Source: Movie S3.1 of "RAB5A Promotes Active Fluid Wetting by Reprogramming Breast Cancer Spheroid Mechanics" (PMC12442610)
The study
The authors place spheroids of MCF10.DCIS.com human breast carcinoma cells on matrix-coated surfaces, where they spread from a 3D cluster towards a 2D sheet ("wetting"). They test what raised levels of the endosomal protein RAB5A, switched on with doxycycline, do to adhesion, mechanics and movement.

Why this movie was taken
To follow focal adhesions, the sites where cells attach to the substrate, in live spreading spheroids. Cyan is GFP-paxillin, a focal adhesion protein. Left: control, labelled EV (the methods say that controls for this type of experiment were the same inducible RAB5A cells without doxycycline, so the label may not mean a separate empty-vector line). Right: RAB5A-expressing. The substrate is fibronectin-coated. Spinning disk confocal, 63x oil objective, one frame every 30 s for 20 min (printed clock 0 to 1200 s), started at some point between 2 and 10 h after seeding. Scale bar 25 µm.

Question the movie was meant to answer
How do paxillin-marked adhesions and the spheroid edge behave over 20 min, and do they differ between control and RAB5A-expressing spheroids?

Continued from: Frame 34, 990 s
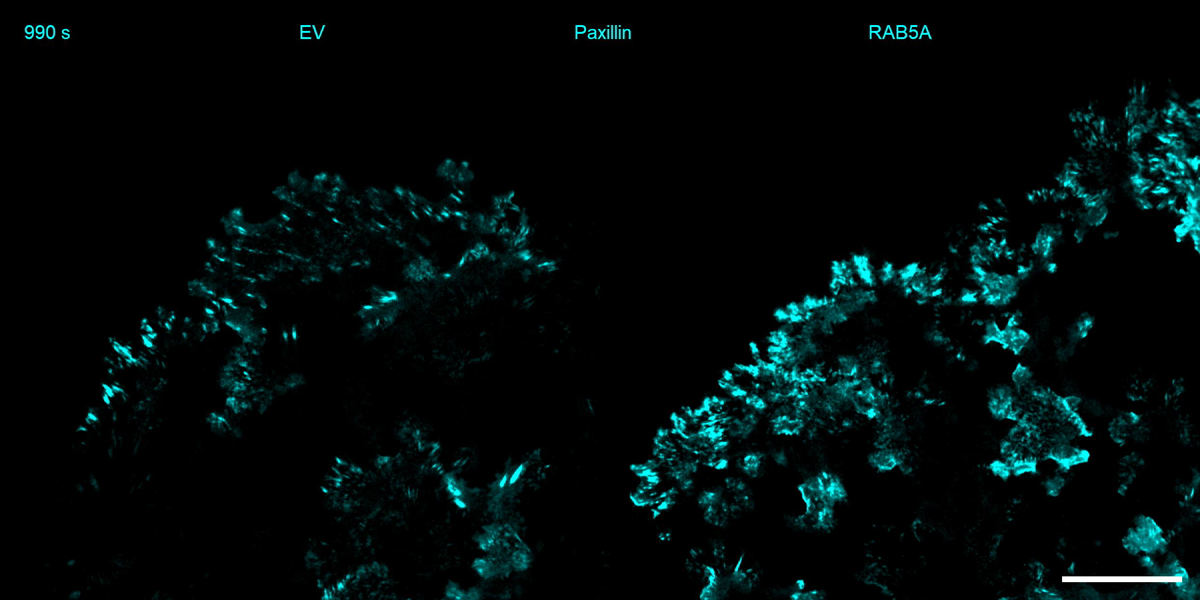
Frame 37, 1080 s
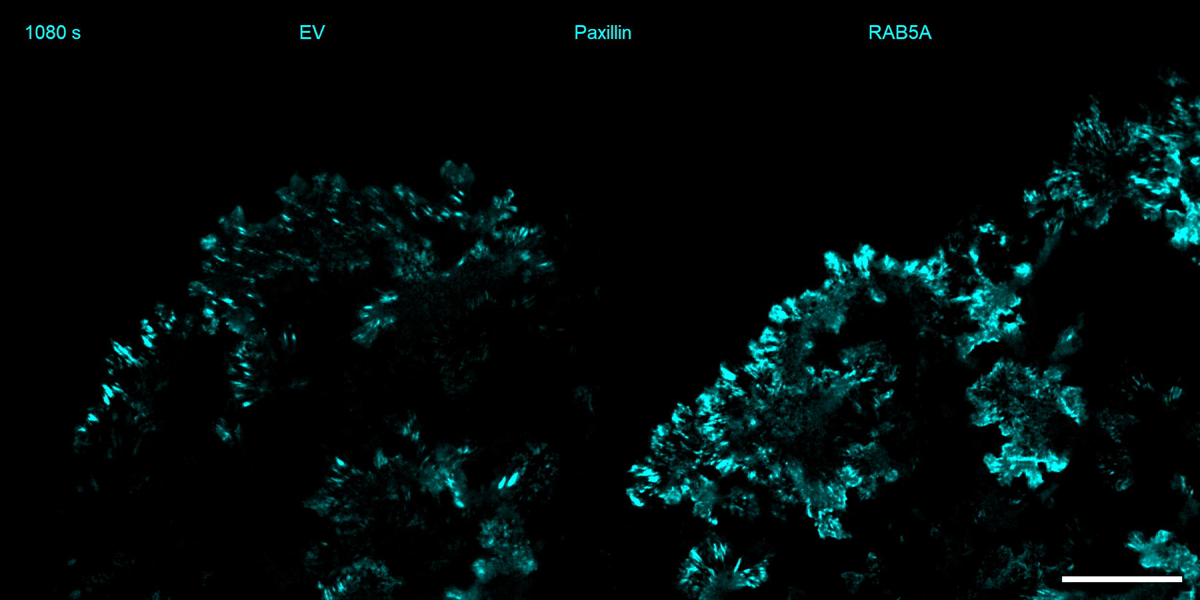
RAB5A cells merge separate footholds into broader contact areas, with adhesions concentrated at the margins. Behind the rim, the rosette's dense streaks loosen by 1020 s; by 1050 s a wide, faintly speckled area has joined a formerly separate patch deeper in, ringed by streaks pointing outward. Probably a thin lamella spread between existing anchors and assembled adhesions at its edge, though re-settling into focus could add signal. Ahead of it, the outer margin gains about another micrometre.

The island split off at 930 s joins the rim cell's adhesion area by 1050 s, so it served as a foothold after the break, although its owner remains uncertain. The fanned area sheds its long straight border and grows lobes in other directions. On its deep side, lobes extend a few micrometres past a thick paxillin line, so that border did not block protrusion. Another deep cell forms a radial fan, while a rounded lobe collapses.

Control cells keep the lobe's arc; one diffuse inner band resolves into distinct streaks, consistent with adhesion maturation.

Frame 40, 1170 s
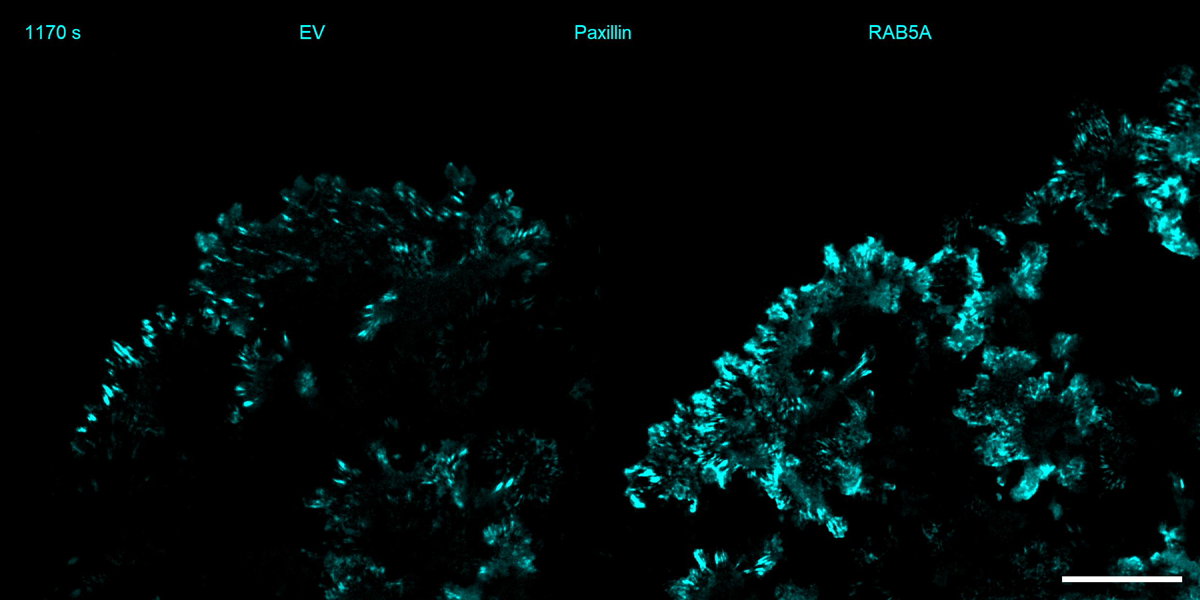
RAB5A cells undo the merger seen at 1050 s, so joining footholds did not stabilise them. The speckled area behind the rim loses paxillin from its inner side; by 1140 s it is pared to a forked set of streaks, and by 1170 s mainly two long, nearly parallel streaks stand out there. The sheet probably retracted around its most loaded adhesions, which were drawn out along the pull, though lifting could remove the fainter signal. Meanwhile, under the rim's crest, a small inward lobe grows into a broad diffuse patch, so protrusion and withdrawal continue within about 15 µm of each other.

Deeper in, the fanned area's thick straight border dissolves between 1110 and 1170 s as lobes spread around a dimmer centre. A rim cell likewise ends with paxillin ringing a poor interior, repeating the clear-the-middle, build-the-margin pattern. The outer edge gains only a micrometre or two.

Control cells keep the lobe's arc and many streaks; one small inner patch appears, and a deeper cell gains fine spots.

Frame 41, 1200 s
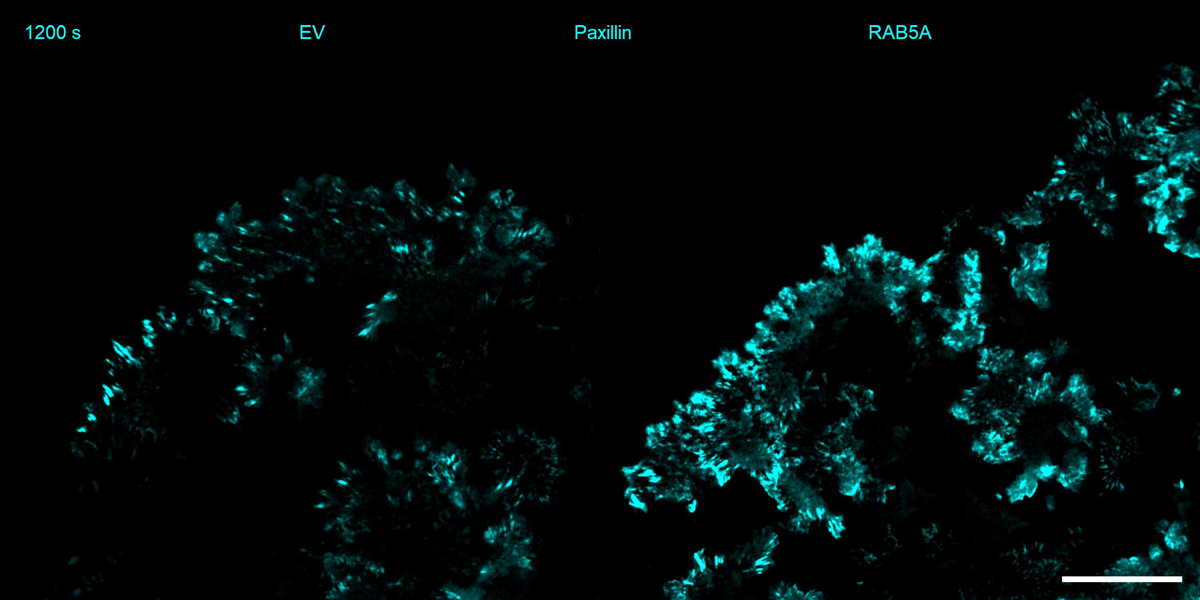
RAB5A cells finish withdrawing the sheet behind the rim, releasing even its last anchors: the two parallel streaks, about 7 µm long at 1170 s, vanish within 30 s. They were probably trailing adhesions that detached as the membrane pulled free, although lifting could also hide them. The broad patch under the crest draws back into a ragged mesh, and the rim cell's ring opens, its inner side condensing into a straight column about 12 µm long. Deeper in, one lobe of the fanned area breaks up while another patch extends a few micrometres.

Control cells keep the lobe's arc, and one inner patch widens; the long-lived thick pair of deep streaks has become thinner and dimmer. Over 20 min, the main RAB5A rim has advanced about 15 µm, close to 0.7 µm per minute, while most of the control front has gained only 0–4 µm and its fastest flank about 7 µm. RAB5A cells also reorganise adhesion areas more extensively beneath the cluster. Faster attachment turnover with sustained protrusion fits both, but one field per condition cannot establish an effect, and integrin trafficking was not measured here.

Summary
Carcinoma cells grip fibronectin through paxillin-containing integrin adhesions. In migrating cells generally, actin pushes membrane forward, and adhesions beneath it either mature under tension or disassemble.

Control cells hold a broad lamellipodium-like lobe. Over 20 min its crest gains about 0–2 µm, its left side up to about 4 µm and its right flank about 7 µm. Rim streaks beside it keep their position from 420 to 1200 s. Deeper adhesions do turn over, and even a thick pair present at 420–990 s is shorter and dimmer at 1200 s.

RAB5A cells move their margin outward almost throughout. The main rim gains about 5 µm by 300 s, 10 µm by 720 s and 15 µm by 1200 s, fastest at first and then close to 0.7 µm per minute overall. Individual adhesions barely shift between frames, so the front probably advances by building new adhesions ahead and dismantling old ones behind. Beneath the cluster, lobes shrink by 420 s and refill by about 510 s, a paxillin-poor hollow opens by 720 s, separate areas merge by 1050 s, and sheets withdraw by 1200 s. The paxillin-covered area in the field nearly doubles.

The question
For these two fields, the movie answers it: edge and adhesions both differ. The RAB5A rim advances several times further than most of the control front. Field drift does not explain this, because tracked adhesions show almost no common displacement in either field. RAB5A cells also exchange adhesions faster: after 2 min the paxillin pattern keeps a correlation of about 0.5 at the RAB5A rim and 0.24 deeper in, against 0.8–0.9 at the control rim and 0.6–0.65 in its inner cells. Control remodelling is thus more local, though its inner cells come close to the RAB5A rim. In the study's brightfield movie of other spheroids on fibronectin, the RAB5A spheroid's radius grows about 0.6 µm per minute over the first three hours and the control's about 0.1, which agrees in direction. In other breast cancer cells on fibronectin, losing Rab5 slows disassembly of paxillin-marked adhesions (PMC10641178), which makes faster turnover with more RAB5A plausible. One field per condition, with different starting shapes, cannot establish a RAB5A effect. The edge is read from GFP-paxillin, so weakly expressing cells could lie beyond it. Adhesion lifetimes, forces and integrin trafficking were not measured.

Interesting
1. RAB5A cells repeatedly clear paxillin from the middle of contact areas and keep it at the margins (720 and 1200 s). This could mean central disassembly with peripheral assembly. I am fairly sure of the pattern but not the cause, since lifting could darken the centres. TIRF or interference reflection with a membrane marker would separate them.

2. RAB5A cells extend and withdraw contact areas well inside the rim, sometimes reusing the same ground (420–540 s), while the rim itself keeps advancing. The inner areas may be cryptic lamellipodia, which in other epithelia reach beneath the cell in front and help direct collective migration (PMC8784505); confidence is moderate. Mosaic membrane and actin labels would identify the owners, and Arp2/3 or myosin II inhibition would test the forces.

3. Control paxillin dims in steps, by about a fifth at 330–390 s and two fifths at 720–870 s, with partial recoveries, while RAB5A paxillin brightens. Steps shared by the whole control field suggest a focus or illumination change more than bleaching or disassembly, so brightness should not be compared between the two. Matched illumination, focus locking and a second membrane label would test this.

